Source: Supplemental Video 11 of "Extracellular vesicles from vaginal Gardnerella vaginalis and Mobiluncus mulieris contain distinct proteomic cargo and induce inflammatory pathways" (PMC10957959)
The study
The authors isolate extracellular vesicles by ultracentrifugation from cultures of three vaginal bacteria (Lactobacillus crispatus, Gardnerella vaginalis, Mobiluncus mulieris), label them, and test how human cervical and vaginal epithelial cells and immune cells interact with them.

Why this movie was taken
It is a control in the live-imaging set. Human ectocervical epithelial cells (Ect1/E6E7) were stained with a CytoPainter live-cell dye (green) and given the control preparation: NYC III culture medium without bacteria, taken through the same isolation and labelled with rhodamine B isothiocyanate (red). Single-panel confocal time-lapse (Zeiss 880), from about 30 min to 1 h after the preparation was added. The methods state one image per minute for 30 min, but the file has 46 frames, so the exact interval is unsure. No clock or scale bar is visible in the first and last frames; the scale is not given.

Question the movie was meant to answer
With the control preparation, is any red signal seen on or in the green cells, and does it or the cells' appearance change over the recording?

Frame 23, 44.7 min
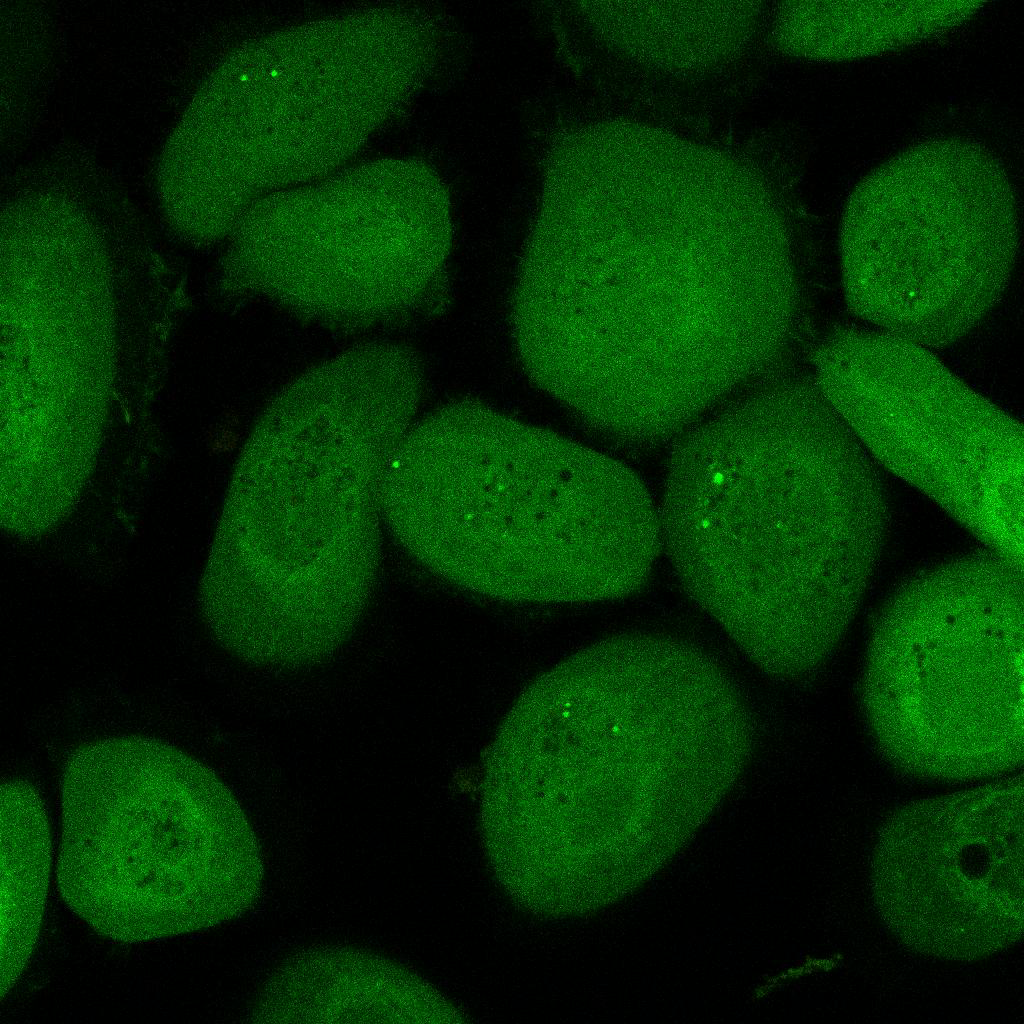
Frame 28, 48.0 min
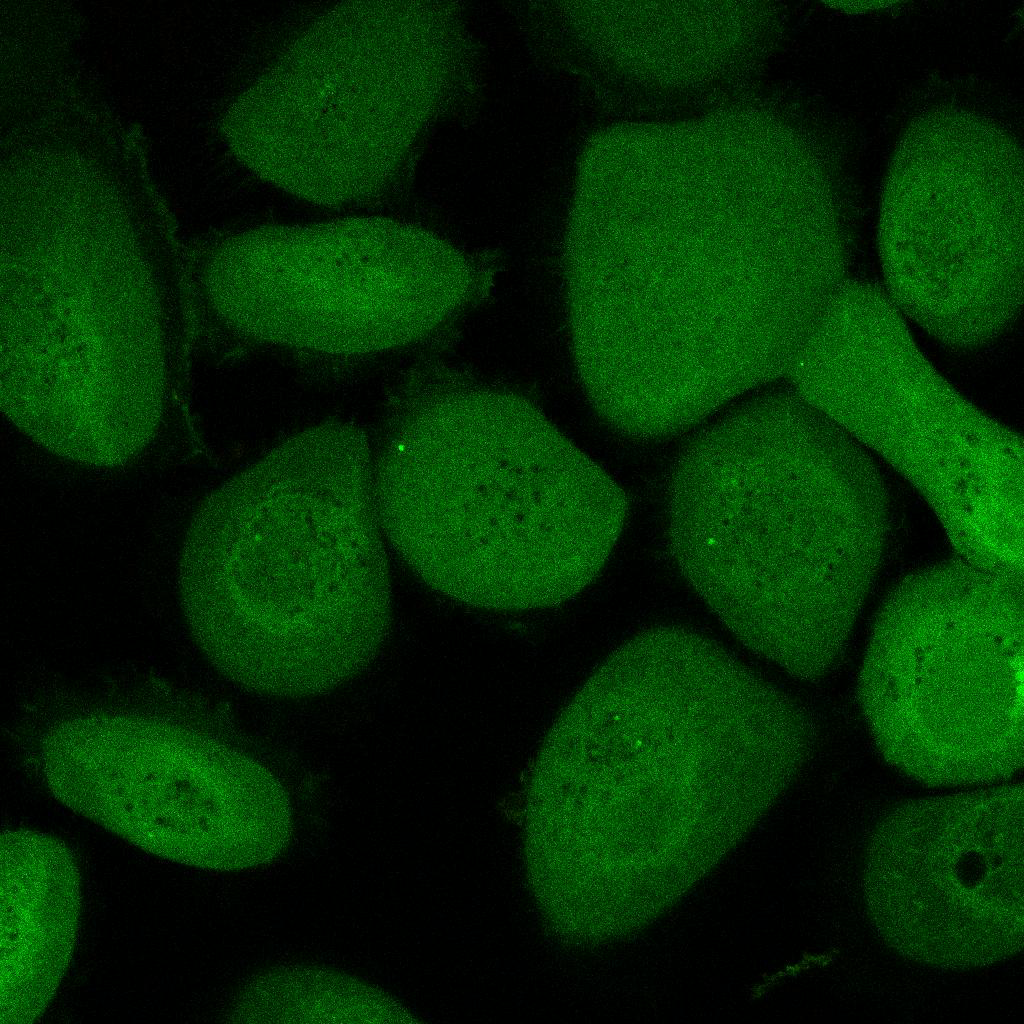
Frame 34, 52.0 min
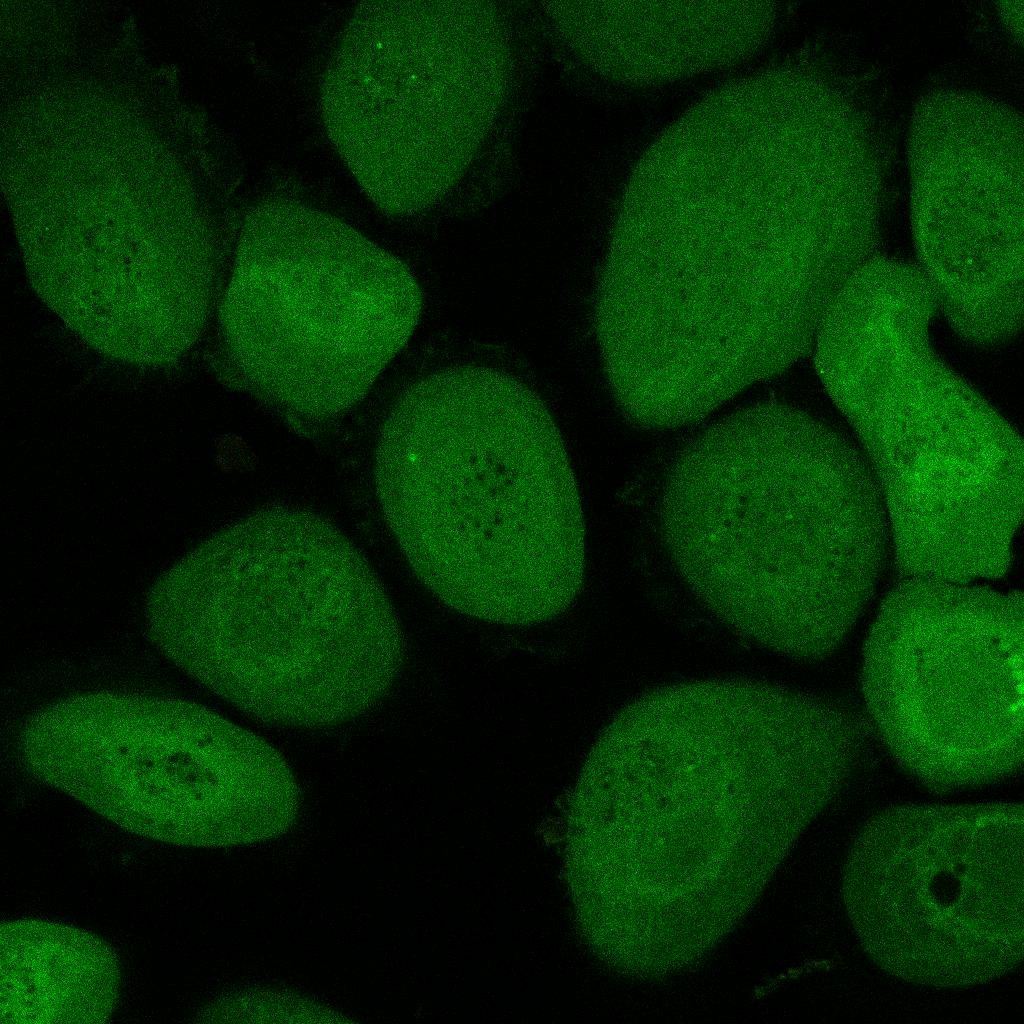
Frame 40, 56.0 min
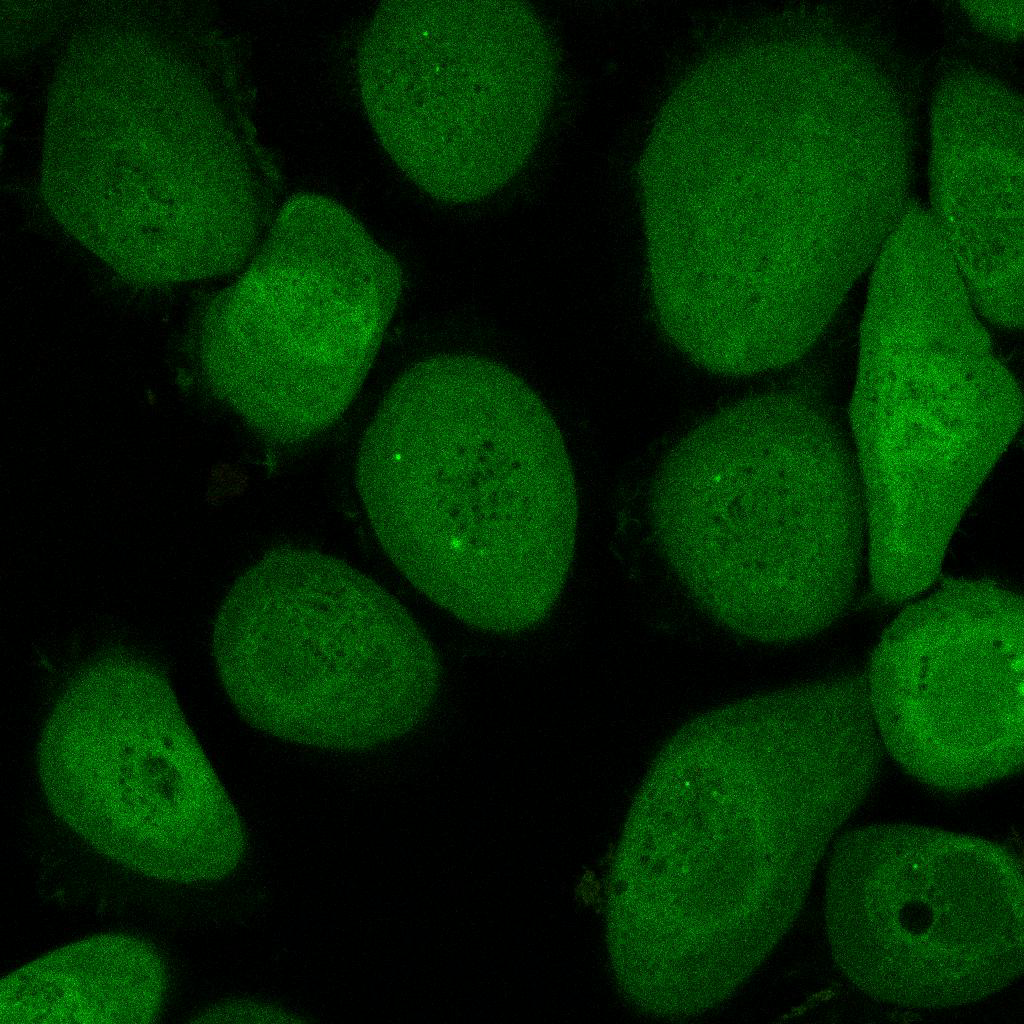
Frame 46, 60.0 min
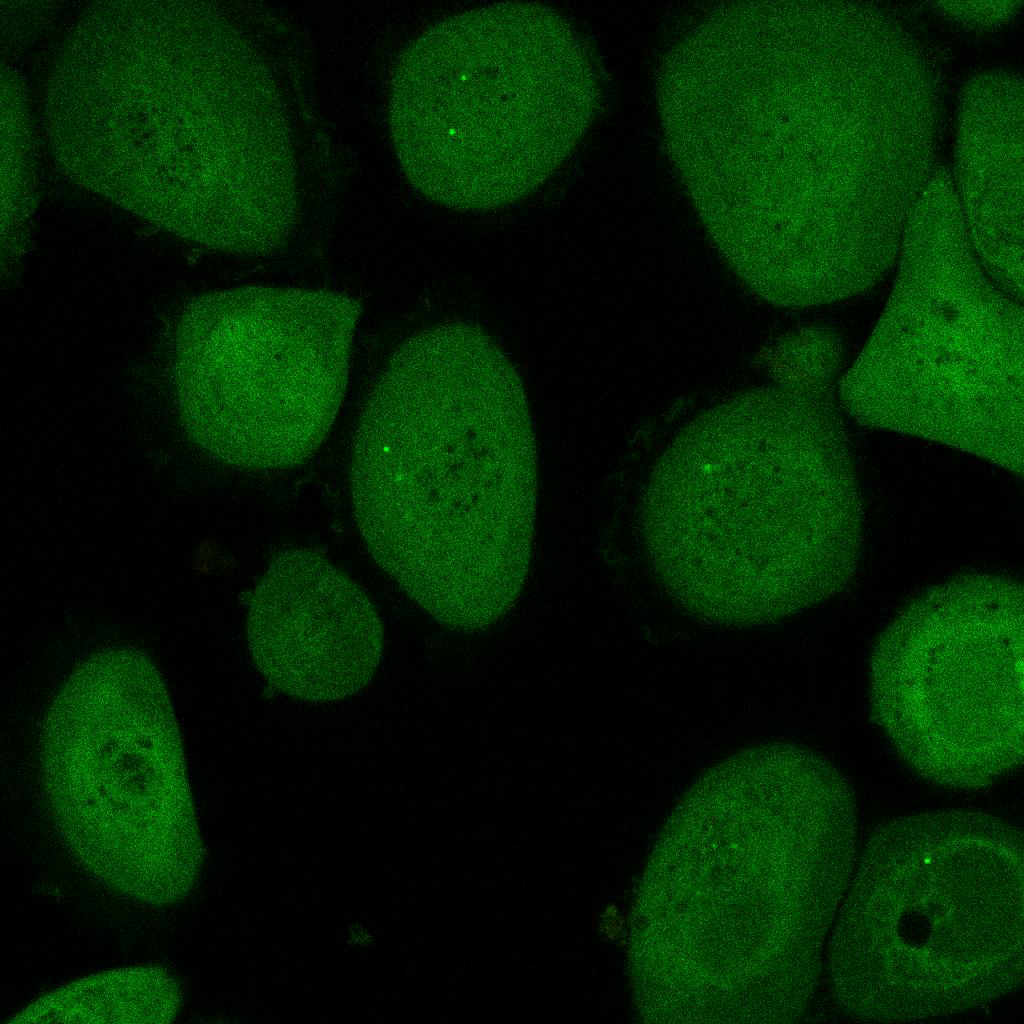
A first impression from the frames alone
A dye-excluding slit appears inside the bright cell right after its foot snaps back. At 56.0 min the bright cell has only small round dye-excluding compartments. At 57.3 min, the first sheet frame after the foot releases, a larger elongated CytoPainter-free slit lies in the cell body. It persists at 58.0 and 58.7 min and is smaller and rounder by 60 min. In other cells, a fast drop in membrane tension or stretch can trap fluid under the membrane as vacuole-like dilations, or trigger macropinocytosis, and these then shrink over minutes. The timing fits such a response here, and the notes do not describe it. If so, spontaneous detachment would give these cells a bulk uptake route with no bacterial cue, which matters for any vesicle uptake assay. A fold, or a compartment rotated into the section by the recoil, is the main alternative.

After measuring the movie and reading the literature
Cell crease seen before snap-back rounds into pocket
In one control cell a thin dark crease was already present in the frame before the cell's tail snapped back, and it then shortened, widened, rounded and shrank like a small closing pocket; whether it holds fluid, and whether the loosening tail helped to make it, is untested.

What cannot be tested comes first: the movie has no fluid tracer, no membrane dye and no depth, and the event happens once. Whether the dark slit contains medium, and why it formed, stay open.

What can be tested is its timing, and that goes against the first reader. The reader's sheets skipped frame 41. In that frame the foot still extends to y=591, and a line 54 px long already crosses the cell body; the foot jumps to y=484 only in frame 42. The frame-41 line is not chance texture: its dip of 0.34 is reached by 0.8% of 8512 windows in other cells and by none of 388 earlier windows in this cell. In the one event available, the slit therefore precedes the snap.

It does not clearly precede the loosening of the foot. The foot narrows from 78 to 63 px between frames 40 and 41. A fainter line at the same height in frame 40 looks like the beginning, but 5.6% of windows elsewhere are as dark, so it is suggestive only. Relaxation during peeling remains a live cause, and the dye deficit rises further, from 71 to 122, across the snap.

Afterwards the line shortens to 22 px, widens from 8 to 15 px, peaks in area at frame 43 and shrinks. I read this as a surface fold closing into a macropinosome-like pocket while a new lobe spreads beside it. Against that reading: the slit is never fully dark, the link to the notched margin is not visible, and an unsealed fold or a compartment entering the section would look similar.

It does not repeat. A shape filter over six movies recovered this slit and 18 other tracks; of 16 shown, only this one is slit-like, and three were not viewed. Of the ten largest edge losses shown, only this one has a slit, though this is also by far the largest and several others run out of the image.

The source paper does not report it in the passages, Fig. 3 or Supplemental Fig. 2. Fold closure into rounding macropinosomes and invaginations or macropinocytosis after imposed relaxation are in print. What is left is one possible case in a cervical epithelial line.

A side finding: Supplemental Fig. 2 labels this field endocervical, while the video legend says ectocervical; five of five cervical movies compared by eye disagree in this way.

The decisive test is dextran with a membrane dye in fast z-stacks, comparing triggered release with spontaneous spreading.

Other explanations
1) Fold that never seals and smooths out or leaves focus: about 20%. FOR: only 55% dark, fades by f46. AGAINST: becomes a compact round void.
2) Relaxation as the foot peels (between f40 and f41, before the snap) makes the crease: about 20%. FOR: foot narrows 78 to 63 px in the same interval in which the line becomes clear; dye deficit then rises 71 to 122 across the snap. AGAINST: faint suggestive line in f40; tension was not measured. The reader's exact version, origin at or after the snap: under 3%, because f41 shows it.
3) Existing organelle or vacuole rotated into the section: about 10%. FOR: single plane. AGAINST: a 54-px line shortening steadily while widening.
4) Nuclear-border or internal-boundary contrast: about 4%; this cell's nucleus is not clearly outlined.
5) Noise or display artefact: under 1% for f41-44.

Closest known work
Nearest: PMC8355319 (opened passages): colliding ruffles close into macropinosomes that become spherical. Same: fold to round void. Differs: macrophages, 3D, PI3K markers. Left as new here: only one possible instance in a cervical epithelial line, next to a tail release.
PMC4490354 (opened passages): stretch release and osmotic change make near-instant invaginations and vacuole-like dilations, resorbed within minutes. Differs: imposed on fibroblasts.
PMC6518962 (opened passages): stretch then relaxation gives dextran-positive macropinosomes in myotubes. Differs: imposed; fluid uptake shown.
PMC10916863 (opened passages): Hydra epithelium, macropinocytosis inhibited by stretch and recovering on relaxation.
PMC3818223 (opened passages): macropinocytosis and edge motion in fibroblasts, analysed separately.
PMC9944300, PMC9012786, PMC4689489: search abstracts only.

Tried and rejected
First void script gave no output, replaced in a check. The a check SNR was misleading for frame 40 and is replaced by the null in a check. The 18-track montage of a check ranked by length and did not include the known slit, so it could not serve as a negative; a check replaces it with a positive control. My first report miscounted the retractions and claimed that the line began before peeling; both are corrected. A check and 23 printouts were cut and are not used as rates. Searches found no paper on tail release triggering macropinocytosis and none on live macropinocytosis in these cervical lines; ten searches at most, so absence is weak.

